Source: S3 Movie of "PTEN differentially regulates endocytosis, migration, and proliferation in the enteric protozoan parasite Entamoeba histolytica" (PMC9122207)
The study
The authors characterise EhPTEN1, a lipid phosphatase of the amoeba. They tag it, overexpress it or silence its gene, and examine uptake of cells and fluid, movement and growth of trophozoites (the motile, feeding stage).

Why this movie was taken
It is the live-imaging part on trogocytosis, in which an amoeba nibbles off and takes in parts of a live cell. HM-1:IMSS cl6 trophozoites expressing EhPTEN1 with GFP at its amino terminus (green) were co-cultured on a glass-bottom dish with live Chinese hamster ovary (CHO) cells stained with CellTracker Orange (shown red). GFP brightness varies between amoebae. Single merged view, Zeiss LSM780 confocal, 63x oil objective, 29 frames. The frame interval is not stated and no clock is printed. Scale bar 10 µm.

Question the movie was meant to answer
Where is GFP-EhPTEN1 in the amoeba while it interacts with and ingests live CHO cells, and does its distribution change over time?

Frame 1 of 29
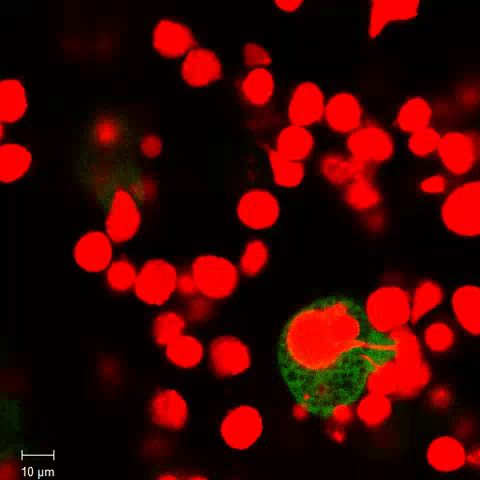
Both amoebae in view are already mid-meal. The main trophozoite, about 35 µm across, holds a lobed mass of CellTracker-labelled CHO material roughly 20 µm wide, and narrow dye-filled strands run from its interior to the CHO cells pressed against its side. This fits trogocytosis: the amoeba grips a live cell, draws part of it into a narrow, membrane-lined tunnel and pinches the piece off. Free CHO cells are about 11 µm, so the mass probably combines several bites or includes a whole engulfed cell. At the opposite edge a labelled piece about 4 µm wide touches the outside of the amoeba and is not yet enclosed.

In other work, PI(3,4,5)P3 is found on the amoeba's pseudopods and phagocytic cups [PMC6563779], where it probably helps organise actin. PTEN phosphatases remove its 3-phosphate, yielding PI(4,5)P2, so where EhPTEN1 sits could determine where that signal is limited or ended.

GFP-EhPTEN1 fills the cytoplasm and is excluded from numerous round vacuoles. In the main amoeba it is about 1.3 times stronger around the strands than in interior cytoplasm. The dimmer amoeba grips a pointed CHO cell in a cup whose two arms are about twice as bright as the rest of that cell, suggesting enrichment at the ingestion site. Its rear is out of focus, which exaggerates the contrast, and thicker or less vacuolated cytoplasm could contribute in both cells.

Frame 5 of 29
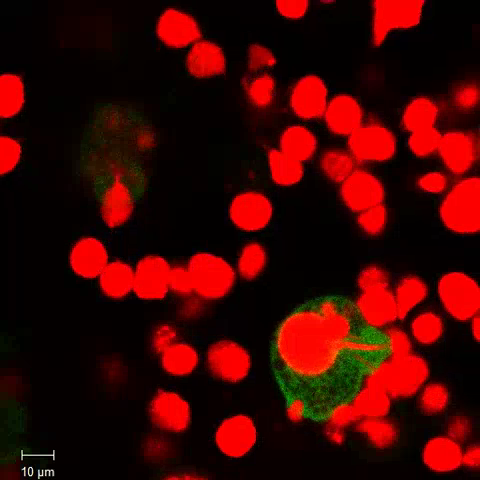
The main amoeba keeps its grip without finishing the bite: the thicker dye-filled strand still joins the internal mass to the prey, while the thinner one has faded, through thinning, pinching off or leaving the focal plane. A wedge of cytoplasm around both strands stays brighter for GFP-EhPTEN1 than the rest of the cell and has few vacuoles. Its persistence supports enrichment at the tunnel, though a dense, actin-rich zone that excludes vacuoles could also concentrate a soluble protein; free GFP in the study's motile amoebae also looks brighter in vacuole-poor pseudopods. No comparable rim surrounds the large internal mass, so the enrichment seems tied to active ingestion.

A second intake is starting at the opposite edge. The labelled piece that lay against the outside now sits in a notch of the amoeba, about three-quarters enclosed, and GFP-EhPTEN1 has begun to brighten in the cytoplasm on its flanks.

The dimmer amoeba pulls harder on its prey. The CHO cell has separated from its neighbours, and its pointed end has been drawn into a fine thread inside the amoeba, probably by actomyosin pulling. GFP-EhPTEN1 remains in two bright arms around this end, still well above the rest of the cell, so the cup pattern holds despite low expression.

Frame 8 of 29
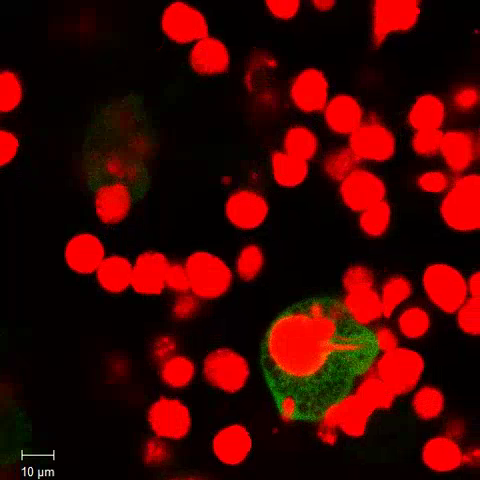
The dimmer amoeba gives the clearest evidence of a completed bite: its prey's drawn-out tip shortened and the CHO cell rounded up, as if released from tension, while a separate labelled body now lies inside the amoeba. GFP-EhPTEN1 still marks the two arms flanking the prey, slightly less strongly than before, and no distinct ring is resolved around the body.

In the main trophozoite the dye-filled strand that reached the prey surface fades in its outer part and now ends a few micrometres inside the cell, still joined to the ingested mass. Closure at the prey-facing end would look like this, but the strands vary in visibility from frame to frame, so the outer part may simply have tilted out of focus. The prey stay pressed against the amoeba, and the GFP-EhPTEN1-rich cytoplasm persists at this contact, where it may be limiting PI(3,4,5)P3 or may simply be the cell's vacuole-poor cortex.

At the opposite edge the amoeba takes in the second piece. Cytoplasm closes around the labelled body, which is now almost wholly inside and has elongated to about 7 by 4 µm. GFP-EhPTEN1 rises beside it to about 1.4 times the interior level during this enclosure, so enrichment appears as a new site forms.

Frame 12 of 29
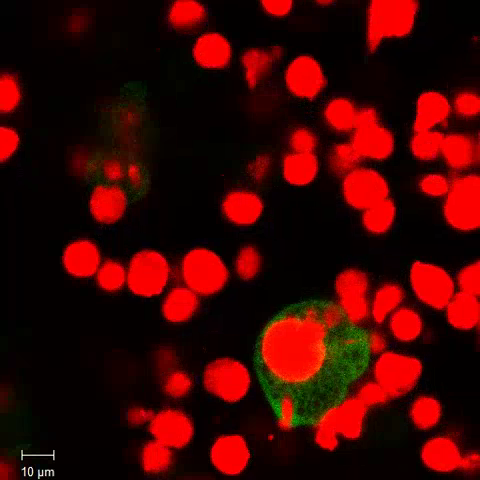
The main amoeba stretches its second meal into a narrow tunnel. At the end opposite the prey cluster, which is now tapering, the enclosed piece has lengthened from about 7 to 10 µm while staying under 4 µm wide, forming a rod that reaches the cell edge. Its lengthening began before any focal change, so it is more likely material still entering through a tight neck, though expulsion is possible. GFP-EhPTEN1 is strong in the cytoplasm flanking it, about 1.4 times the interior level, and falls back within about 3 µm of the rod.

The large ingested mass, pear-shaped with strands attached, is now nearly spherical, and only a short dye-filled remnant lies in the cytoplasm toward the prey. Release from tension after scission could round the mass, but both changes came in a single step while many CHO cells also changed apparent size, so a shift of focal plane explains them at least as well. GFP-EhPTEN1 near the remnant is only modestly raised in this plane, with no continuous rim on the large mass.

The dimmer amoeba now shows two distinct internal labelled bodies and still holds its prey, which has become round, with the GFP-EhPTEN1-bright arms lying beside the bodies.

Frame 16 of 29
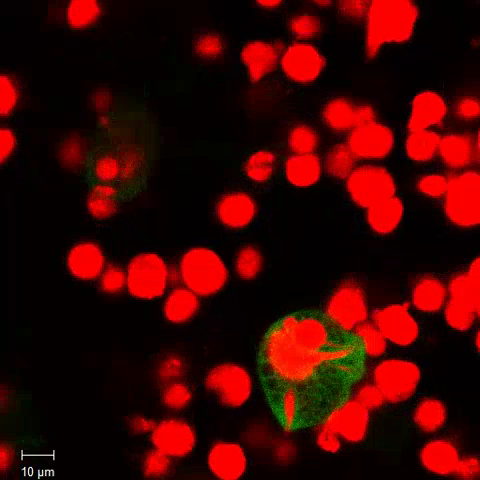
The main amoeba is still processing a connected meal. A thick strand now fans out of the mass and tapers toward the prey-facing edge, with thinner ones alongside. They returned largely in one step as neighbouring CHO cells also changed outline, which favours refocusing over regrowth and means the strands had probably left the focal plane rather than been cut. The taper fits prey material drawn through a narrow neck, but the tip stops just short of the prey, so scission there remains unresolved. The mass now shows a distinct round body among lobes, supporting several ingested pieces.

GFP-EhPTEN1 is again about 1.4 times the interior level around the strands near the prey, and equally strong beside the rod at the tapered end, now a slender spindle reaching the cell margin, without a comparable rim on the large mass. This again links enrichment to narrow, tunnel-like sites.

In the dimmer amoeba, one internal body has widened from about 4 to 6 µm while the prey beside it shrinks in this plane, which a focal shift or further transfer could explain. The prey has gained a dark cleft, possibly a bite constriction, though an unattached CHO cell shows similar clefts.

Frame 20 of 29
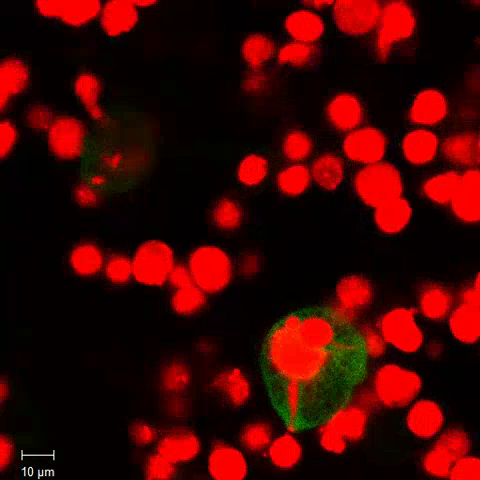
The main amoeba appears to be feeding through two separate sites on one meal. At its tapered end, the spindle now runs as a continuous strand from the ingested mass to the cell margin, where its narrow tip meets a CHO cell just outside. This favours prey drawn in through a tight neck over expulsion. The link and the cell appeared as focus shifted, so the tunnel probably existed before. The same shift could explain why the prey-facing strands shrank to a thread, so I would not call that scission.

GFP-EhPTEN1 stays stronger at the tapered tip and in the prey-facing cytoplasm, with no distinct rim on the large mass, so the enrichment still follows the narrow sites.

The dimmer amoeba redirects its GFP-EhPTEN1. The brightest zone has moved from the end holding the first prey round to the flank facing another CHO cell, where it is nearly twice the level of the far side. This could be a new contact forming, though the far side is blurred, which exaggerates the difference. At the first prey, the cleft widened before the refocus, leaving a small labelled piece inside the edge, which supports a bite. A third CHO cell points a beaded tail at this amoeba, possibly a further bite.

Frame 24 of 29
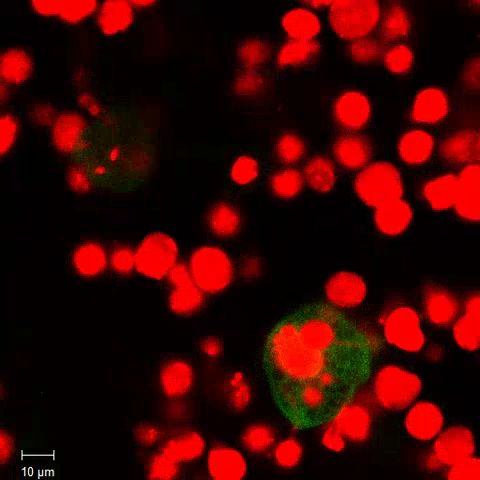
The main amoeba's second feeding site may be closing, though the evidence is mixed. The strand from the ingested mass to the tapered tip fades over several frames and is gone by the last, leaving only a faint labelled speck at the cell margin. Meanwhile a round body about 6 µm wide, and then a smaller one, appear in the cytoplasm nearby. It is tempting to read these as the strand pinched into vesicles, but the larger body appeared beside the strand while it was still visible, so it is more likely an earlier bite coming into view. CHO cells elsewhere sharpen or blur over the same frames, so focal drift could also hide the strand.

The two sites now part ways for GFP-EhPTEN1. At the prey-facing site the enrichment falls from about 1.4 to 1.2 times the interior level, although a thin dye-filled thread remains there, while the tapered tip keeps its level after its strand disappears. General bleaching or dimming would not lower one site alone, but a changed section through the cell could. Neither round body has a distinct rim, so enrichment still fits contact zones better than internalised cargo.

The dimmer amoeba presses a GFP-EhPTEN1-bright bulge into the side of a second CHO cell, flattening it and leaving a small labelled nub at the contact, as if beginning another bite. It retains two small, compact labelled pieces.

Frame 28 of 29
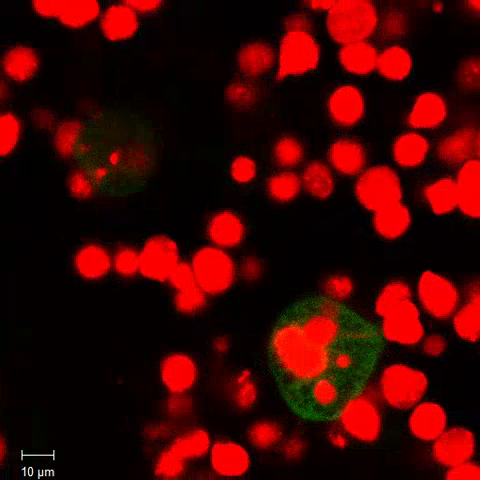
The main amoeba now seems to have let go at its tapered end while still holding on at the prey-facing site. The tapered end loses its point and rounds off over these frames, and the strand there does not return. This favours closure and release from tension, although CHO cells again change outline with focus. The prey-facing thread persists, running from the ingested mass to a corner of the amoeba that has sharpened toward the prey. Tension along a still-attached tunnel could produce that shape, probably through actomyosin.

GFP-EhPTEN1 at the former tapered end goes from a compact bright patch to a broader, weaker zone, which suggests enrichment declines once a site is finished. It remains only modestly stronger around the thread and its tip. The two round bodies look larger and brighter, more likely from coming into focus than from growth, and neither has a distinct rim. The large mass has a yellowish edge, but dye and GFP overlapping through blur could explain it.

The dimmer amoeba stays engaged with two prey. The second CHO cell remains flattened against its GFP-EhPTEN1-bright flank with the small labelled nub between them. One of the two internal pieces has shifted and extends toward the first prey, so that the prey and both pieces lie in a beaded line. That piece may therefore belong to a tunnel still in use, or a new pull may have begun.

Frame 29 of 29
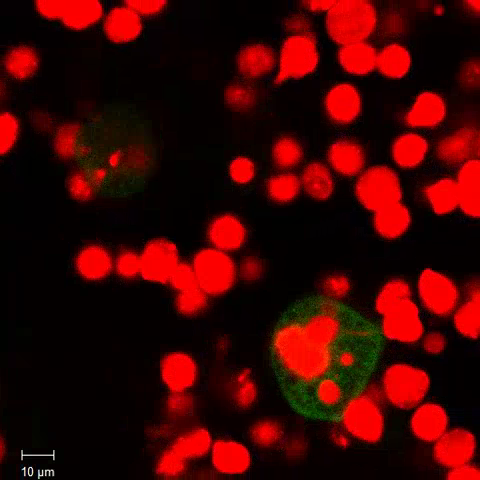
The system barely changes over this last step. The main amoeba keeps its prey-facing bite open: the thin dye-filled thread still runs from near the ingested mass toward the pointed corner, so neither scission nor further uptake is visible. The two round bodies, about 7 and 4 µm wide, hold their size and shift only slightly in the cytoplasm, as expected of separate internalised cargo. The formerly tapered end stays rounded, consistent with that site being finished.

GFP-EhPTEN1 remains spread through the cytoplasm, at most about 1.2 times stronger near the corner and along parts of the edge, with no distinct rim on either body. Across the movie, EhPTEN1 is mainly cytoplasmic, with repeated enrichment in cups and around narrow feeding tunnels. It builds up beside a piece being taken in, weakens later, even at the prey-facing site where a thread persists, and does not follow the cargo inward. That would suit local control of PI(3,4,5)P3 during trogocytosis, but the movie shows neither the lipid nor enzyme activity, and vacuole-poor cortex could contribute.

The dimmer amoeba keeps its grip on both CHO cells, with the extended labelled piece still reaching toward the first.

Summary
*Entamoeba* trogocytosis combines gripping a live cell, drawing part of it through a narrow tunnel and pinching off the piece. Times are frame numbers because the interval is unknown. At frame 1 the main trophozoite already held a large CHO-derived mass, with dye-filled strands reaching toward attached prey. These strands varied in visibility and survived as a thin thread to frame 29, so their apparent loss at frames 8–14 was probably a focus effect. At the opposite end, a labelled piece lying outside the cell at frame 1 was enclosed by about frame 9 and drawn out into a spindle over 10 µm long (frames 11–16), which later joined the mass to a CHO cell outside (frames 19–20). That strand disappeared by frame 24 and the end rounded by frames 28–29, suggesting closure and release. Two round bodies, probably earlier bites, were clear from about frame 24. A dimmer amoeba gripped a CHO cell in a GFP-bright cup (frames 1–6) and drew out its tip, which retracted by frame 8 as a labelled body appeared inside; it then engaged a second CHO cell (frames 18–29). GFP-EhPTEN1 stayed mainly cytoplasmic, stronger at cups and tunnels.

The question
Largely answered for location, less so for mechanism. GFP-EhPTEN1 is distributed through the cytoplasm, excluded from vacuoles, and stronger at feeding sites: about 1.3–1.5 times interior cytoplasm at the prey-facing strands and tapered end of the main amoeba, and up to twice the rest of the cell in the dimmer amoeba's cup, where blur inflates the contrast. Its distribution changes. It rose beside the piece being enclosed (frames 1–7), fell at the prey-facing site (frames 18–24), then weakened at the tapered end (frames 25–29); in the dimmer amoeba it moved toward a second prey (frames 16–20). No distinct rim was resolved on the large mass or round bodies, suggesting it does not persist on internalised cargo. In other work, the kinases EhAGCK1 and EhAGCK2 likewise mark tunnels and leave the new trogosomes [PMC5524646]. In the study's free-GFP amoebae, cells ingesting dead prey show a weaker bias (mostly 1.05–1.2 times), but vacuole-poor pseudopods of moving cells reach similar ratios (about 1.2–1.7). Focal drift, vacuole-poor cytoplasm and the lack of a free-GFP control with live prey prevent a firm claim of recruitment.

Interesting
1. One amoeba seems to feed through two sites at once, both strands leading to the same mass (frames 16–20). Enrichment later fell at one site while holding at the other (frames 18–24). Ingestion may be controlled locally, with bites sharing or merging into one compartment. Moderately sure of two sites, unsure of merging. Test with two prey dyes, a membrane marker and fast z-stacks.

2. A thin prey-facing strand is visible in most frames and remains at frame 29, although GFP-EhPTEN1 there has weakened. Scission may be a slow step, or repeated bites may use the same place. Low to moderate confidence, since focus shifts hide strands. Test with timed volumetric imaging of actin and PI(3,4,5)P3 reporters, in control and EhPTEN1-silenced amoebae.

3. The dimmer amoeba's prey rounded up and kept its dye after an apparent bite (frames 5–8), suggesting its membrane resealed or stayed closed, at least briefly. Moderate confidence in the bite, low in survival. Test by following bitten cells with a membrane-impermeant death dye and a calcium reporter.

